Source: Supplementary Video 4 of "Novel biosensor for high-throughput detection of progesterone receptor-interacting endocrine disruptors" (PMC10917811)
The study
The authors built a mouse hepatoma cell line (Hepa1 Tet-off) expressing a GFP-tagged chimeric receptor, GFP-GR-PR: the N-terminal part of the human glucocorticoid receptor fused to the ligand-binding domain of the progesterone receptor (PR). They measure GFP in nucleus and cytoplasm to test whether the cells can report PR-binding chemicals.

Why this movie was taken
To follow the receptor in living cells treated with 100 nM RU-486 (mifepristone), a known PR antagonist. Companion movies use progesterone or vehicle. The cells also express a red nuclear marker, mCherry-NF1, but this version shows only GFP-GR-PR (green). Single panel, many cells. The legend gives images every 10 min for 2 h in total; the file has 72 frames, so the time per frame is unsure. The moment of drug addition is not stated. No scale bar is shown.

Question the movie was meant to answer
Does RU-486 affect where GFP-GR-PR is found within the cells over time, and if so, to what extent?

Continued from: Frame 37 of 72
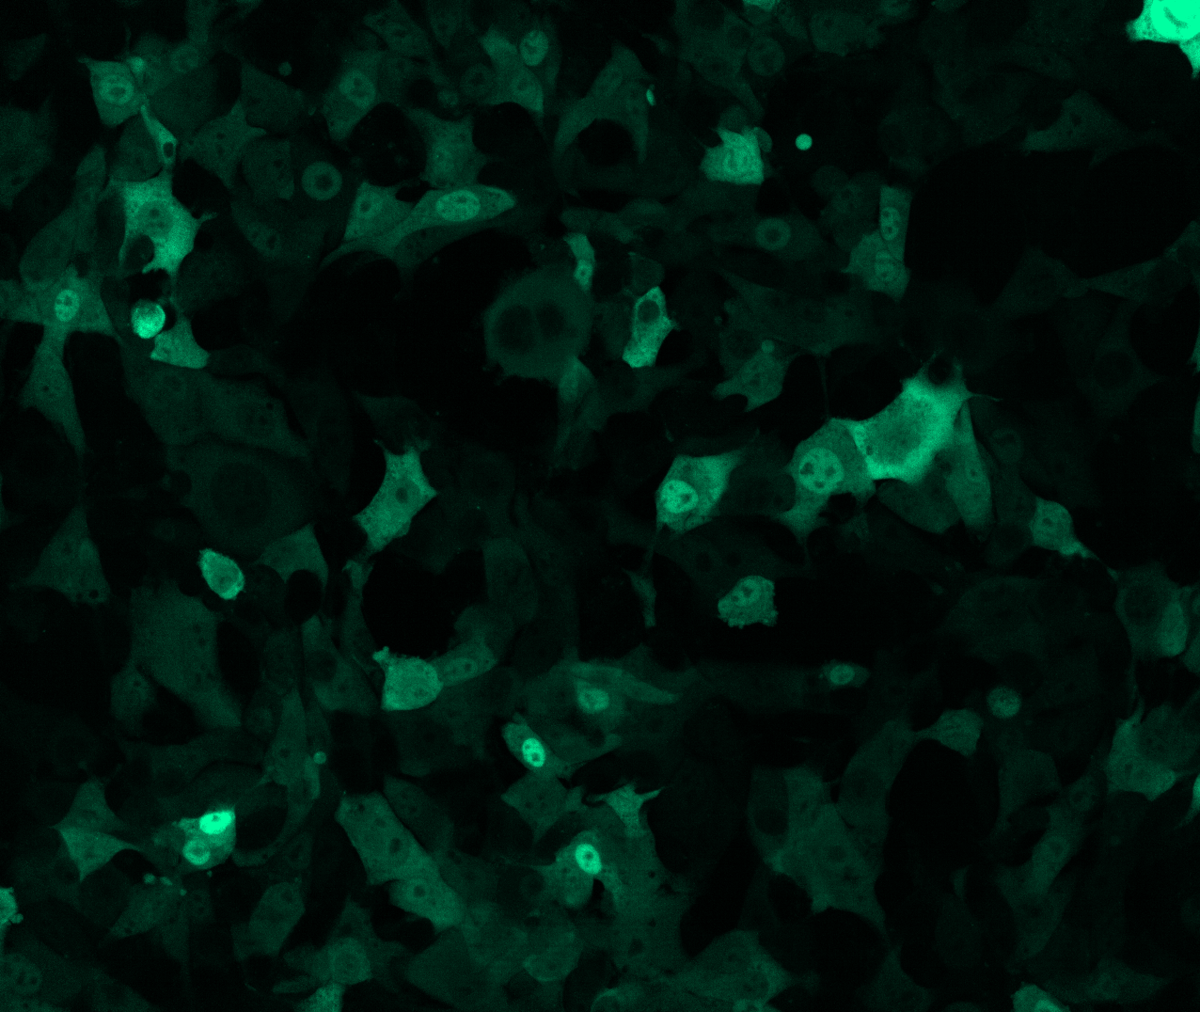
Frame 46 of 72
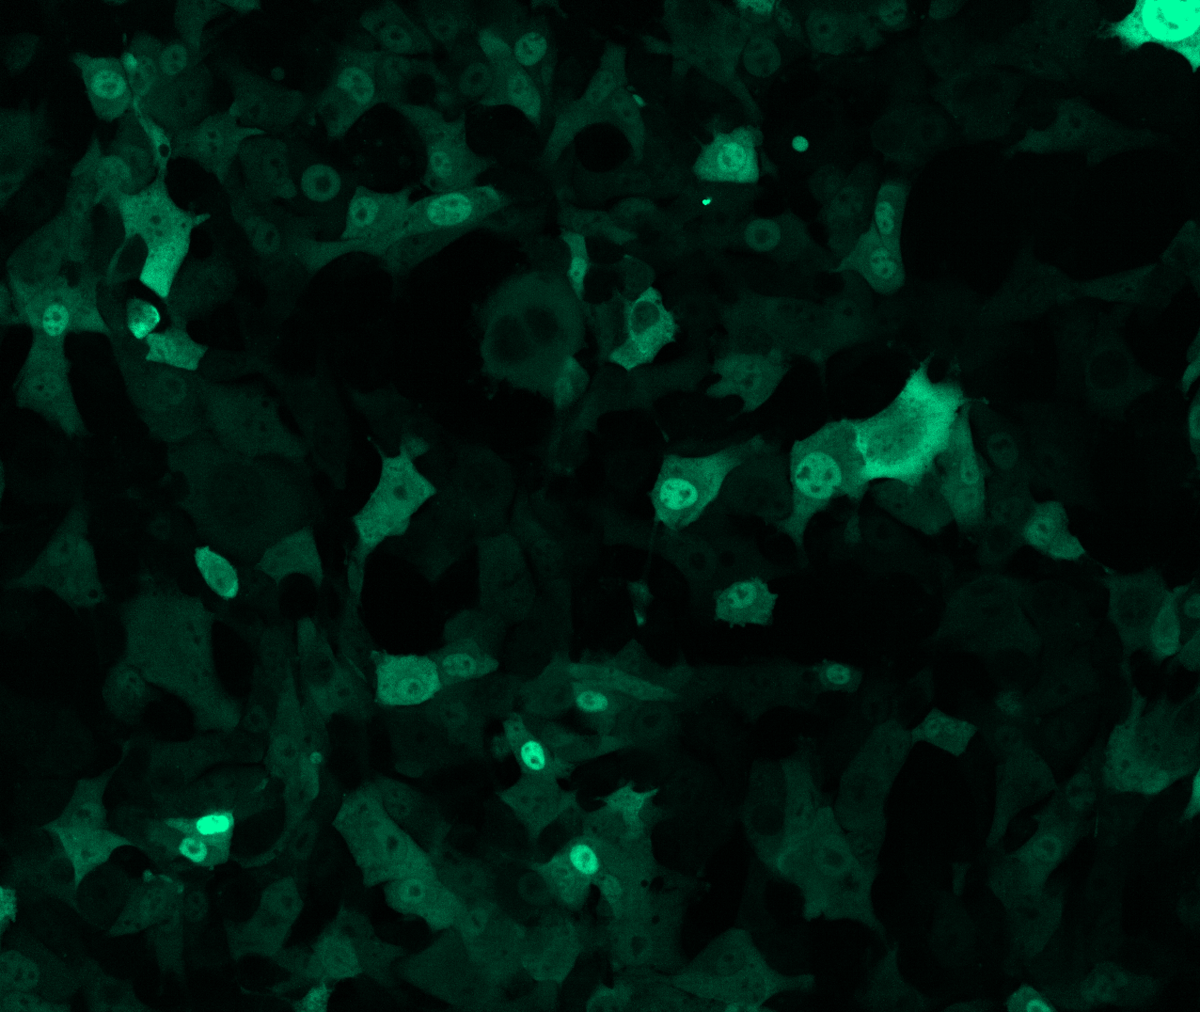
GFP-GR-PR import is reaching most of the population, so RU-486 is still shifting the balance toward nuclear retention: the median nuclear-to-cytoplasmic ratio rises to about 1.2 and two thirds of cells now exceed 1. The cell beside the long bright cell above the large gap, whose nucleus was only slightly brighter than its cytoplasm, now shows it clearly around a dark, probably nucleolar spot; nuclei also strengthen in the blocky cell near the upper edge and the stacked pair to its right. Early responders keep gaining. The isolated cell puts out short pointed processes yet keeps a bright nucleus, which weakens rounding as the explanation.

The response remains uneven. The binucleate cell and the elongated cell right of the large spread cell still exclude receptor; the latter broadens and roughens its edge without losing its dark nucleus. The cell with the very large nucleus reaches about three quarters of its cytoplasmic level, a slow member of the same trend. Brighter cells tend to sit at higher ratios, but expression alone predicts the response poorly.

At the left, a bright cell extends downward toward a rounded bright body, which narrows into a wedge inside a dark space. The nuclear marker forms a dense clump within that body, so it is probably a dying cell with condensed chromatin; engulfment is unproven.

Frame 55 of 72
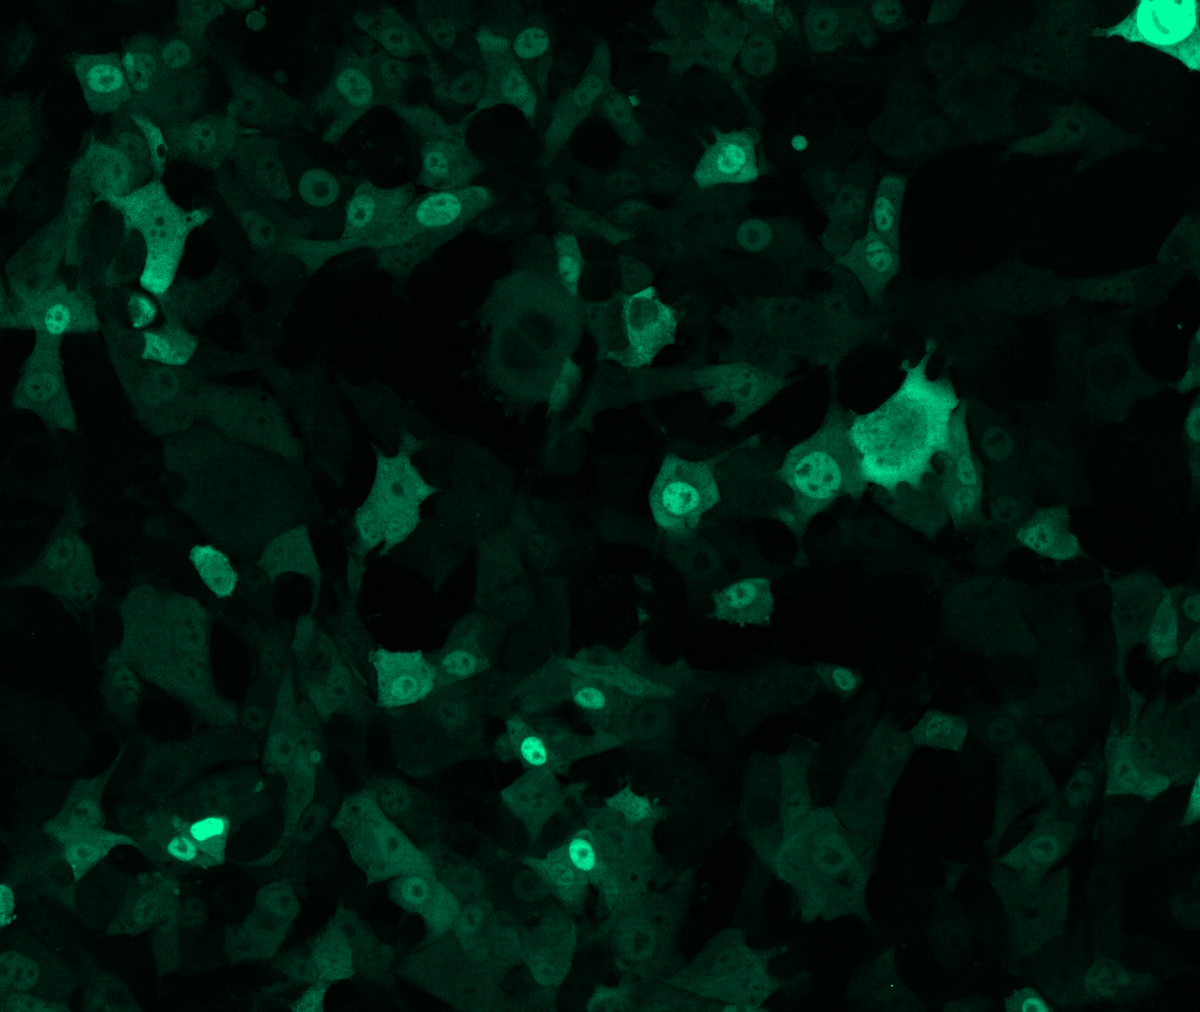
GFP-GR-PR keeps moving into nuclei with no sign yet of a steady state. The median nuclear-to-cytoplasmic ratio rises from about 1.2 to 1.3, nearly as fast as before, and cells that responded early climb from about 1.7 to 2.0. Import, with nuclear retention, therefore still outruns export under RU-486, while the cytoplasm thins without emptying. In the blocky cell beneath the mid-left gap the nucleus separates more clearly from bright cytoplasm, and the cell beside the long bright cell above the large gap also gains. The left neighbour of the bright central cluster retracts its process and becomes compact, yet its nucleus stays about twice as bright as its cytoplasm.

The laggards now divide into two kinds. The cluster's right-hand cell loses its dark centre as it contracts and grows spiky, reaching roughly even signal, and the very large nucleus closes to about 0.85 of its cytoplasm while its outline stays sharp in the nuclear marker, so its fading contrast is receptor entry and not lost focus. The cell right of the large spread cell still excludes receptor at little over half the cytoplasmic level, even as it withdraws its lower tail. The large cell's two nuclei press together and look like one dim area, but both remain distinct in the nuclear marker and receptor-poor.

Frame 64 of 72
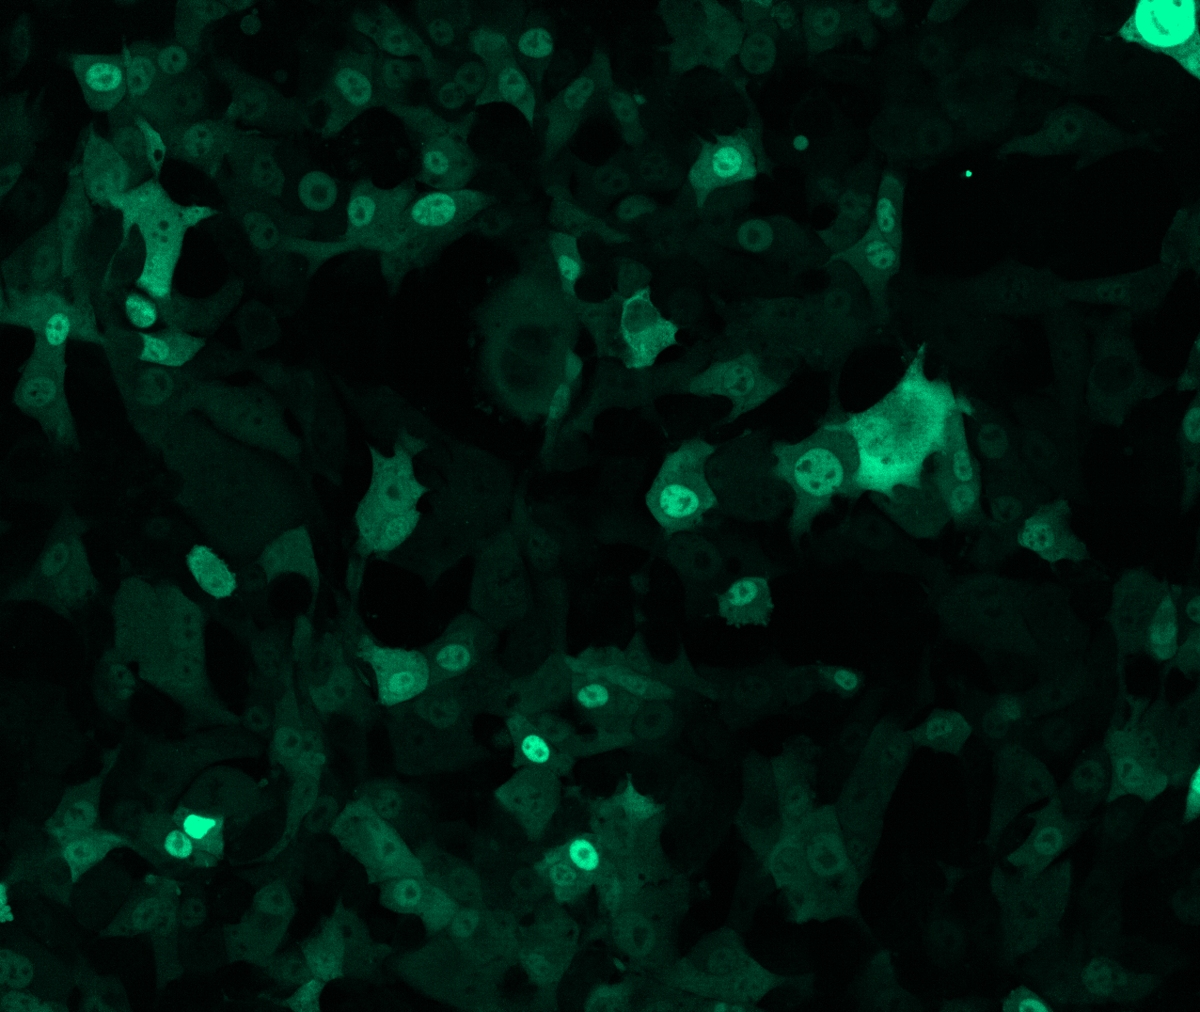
GFP-GR-PR is still accumulating in nuclei, only slightly more slowly than before. The median nuclear-to-cytoplasmic ratio edges from about 1.30 to 1.36 and three quarters of tracked cells continue to rise; early responders gain less in this stretch, from about 2.0 to 2.1, with substantial cytoplasmic signal left. Import under RU-486 thus still exceeds export in most cells. In the blocky cell beneath the mid-left gap, the nucleus gradually stands out more from the cytoplasm and stays distinct as the upper edge draws in, so continued import and retention is plausible, though thinning cytoplasm could add contrast.

The cluster's right-hand cell smooths its lower edge and spreads against its neighbour, and a nucleus with darker spots now emerges from its haze, slightly brighter than its surroundings: a late responder crossing over. The very large nucleus comes close to evenness. The spiky cell right of the large spread cell still excludes receptor, and so do both nuclei of the large binucleate cell.

The wedge-like body at the left rounds into an oval inside a dark space. The nuclear marker in it remains a dense clump, so a dying cell is still the likelier reading.

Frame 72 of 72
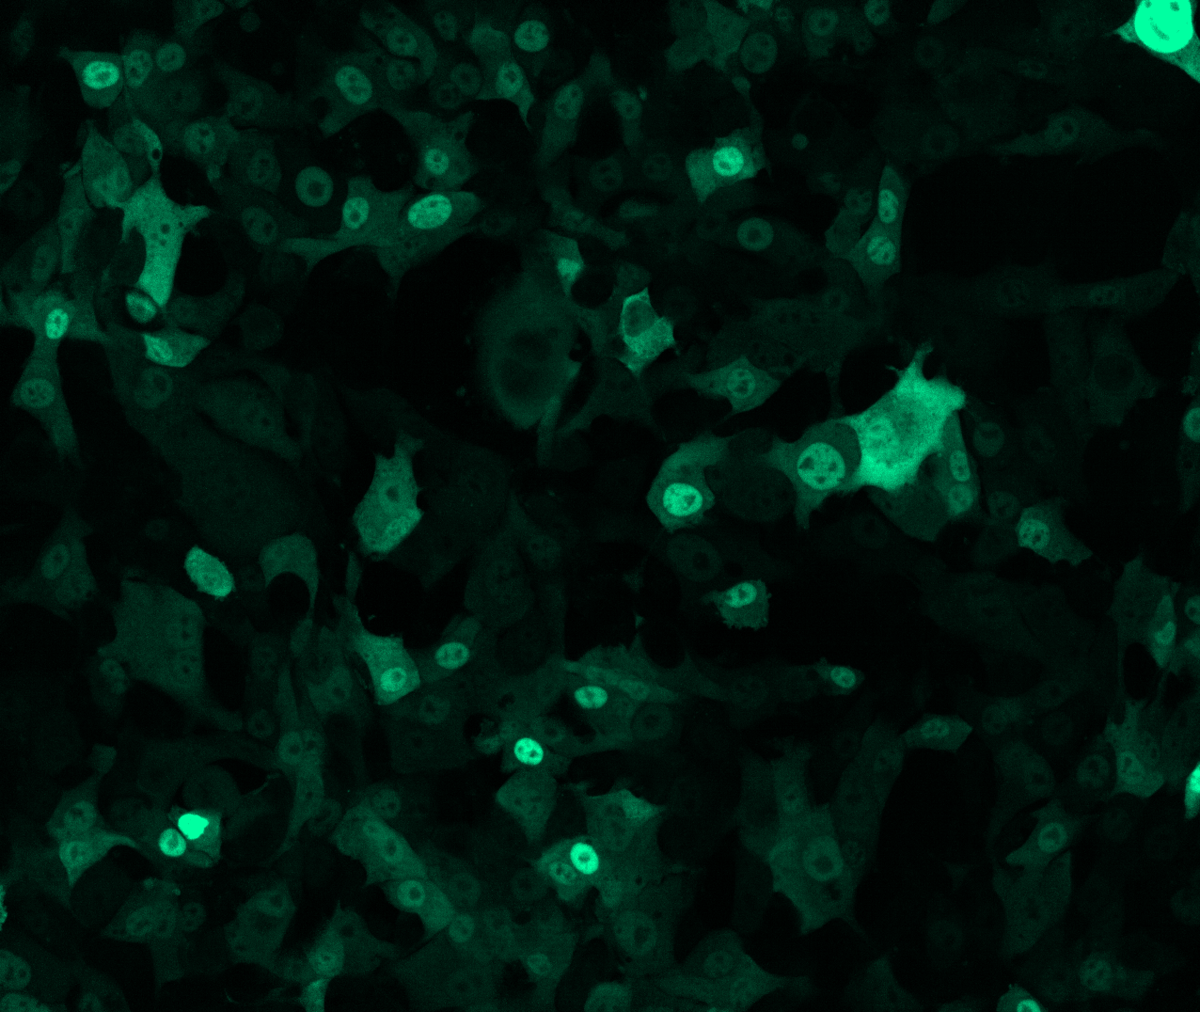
GFP-GR-PR ends the movie nuclear-enriched in most cells and still moving inward. The median nuclear-to-cytoplasmic ratio reaches about 1.5, four in five cells exceed 1, and early responders average about 2.3, so RU-486 has not brought import and export into balance by the last frame. Cytoplasmic receptor nevertheless remains substantial. The blocky cell beneath the mid-left gap shifts further: its nucleus stands out more strongly while the surrounding cytoplasm stays bright, which favours retention over simple thinning. The cluster's right-hand cell keeps the spotted nucleus it has gained, now about a third brighter than its surroundings, and the very large nucleus reaches evenness with its cytoplasm.

The spiky cell right of the large spread cell and the two nuclei of the large binucleate cell keep receptor out to the end, so the response never becomes universal. The small oval body at the left dims as the cell above extends over it; its dense nuclear marker suggests a dying cell, though no death event was seen.

Over the movie, the receptor moves from largely cytoplasmic to nuclear-enriched in most cells. Vehicle-treated cells in the companion movie stay near 0.6 throughout, so the shift can be attributed to RU-486 rather than to imaging or time. Progesterone drives the same receptor to about 5.9 in as many frames and passes this final value by about frame 15, so the antagonist permits a slower, incomplete version of the same translocation.

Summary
GFP-GR-PR is a ligand-controlled shuttling receptor: its PR domain binds the drug, and its GR part probably supplies the cytoplasmic resting state, as Hsp90 complexes do in related receptors. At frame 1 most nuclei are darker than the cytoplasm, with a median nuclear-to-cytoplasmic ratio of about 0.6. That ratio starts to creep up by frame 10 (0.67), is 0.8 at frame 19 and 0.9 at frame 28, when a subset has receptor-rich, spotted nuclei, passes 1 before frame 37, and reaches 1.3 at frame 55 and 1.5 at frame 72. The rise is nearly linear, slowing only slightly after frame 55, and early responders keep gaining, so there is no plateau. Nuclear signal grows while cytoplasmic signal falls without emptying: import and retention still outrun export at the end.

Timing is uncertain. If 72 frames span 2 h, frames 19, 28 and 55 fall near 30, 46 and 91 min; at 10 min per frame, near 3, 4.5 and 9 h. Addition time is unknown, but the untreated-looking start and prompt rise here and in the progesterone movie suggest dosing close to frame 1. Cells also retract, spread and move throughout; I saw no clear division.

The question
Answered, apart from absolute timing. RU-486 moves GFP-GR-PR into nuclei: using mCherry-NF1 in the companion recording of this field to outline nuclei, the ratio rises about 2.5-fold and four in five cells end above 1. In the vehicle movie it stays at 0.60 to 0.64, so drift or imaging does not explain the shift. The extent is incomplete: with progesterone the ratio goes from 0.62 to about 5.9 in the same number of frames, and nearly every cell ends nuclear. RU-486 is therefore a slower, weaker driver of the same translocation. Because the ratio is still climbing, frame 72 is not its ceiling. Transcription was not observed here, so import alone does not separate agonist from antagonist.

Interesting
1. Neighbours differ in pace more than in whether they respond. Over 90% of tracked cells gain at least 1.3-fold, yet they cross evenness at very different times. Brighter cells start and end at higher ratios, but brightness explains little of the fold change. Drug efflux, metabolism or chaperone supply could differ. Heterogeneity is certain, its cause unknown. Test: track ratios per cell across doses, with efflux inhibitors, then wash out and re-dose.

2. A few nuclei stay closed. The spiky cell right of the large spread cell and both nuclei of the large binucleate cell hold ratios of only about 0.6 to 0.7 at frame 72, while their nuclear marker stays sharp, so focus is not the cause. The binucleate cell also has unusual mCherry-NF1 in its cytoplasm, which hints that nuclear import in general may be impaired there. Moderately sure of the observation, low confidence in the cause. Test: an unrelated import reporter in the same cells.

3. The cell with the very large nucleus, about four times the typical area and probably polyploid, climbs slowly from about 0.4 to evenness at frame 72 with its nuclear outline sharp in mCherry-NF1. Nuclear size does not predict the response across the population, so a larger volume is not a sufficient explanation. Test: z-stacks with DNA content measured, relating import rate to nuclear volume in many such cells.

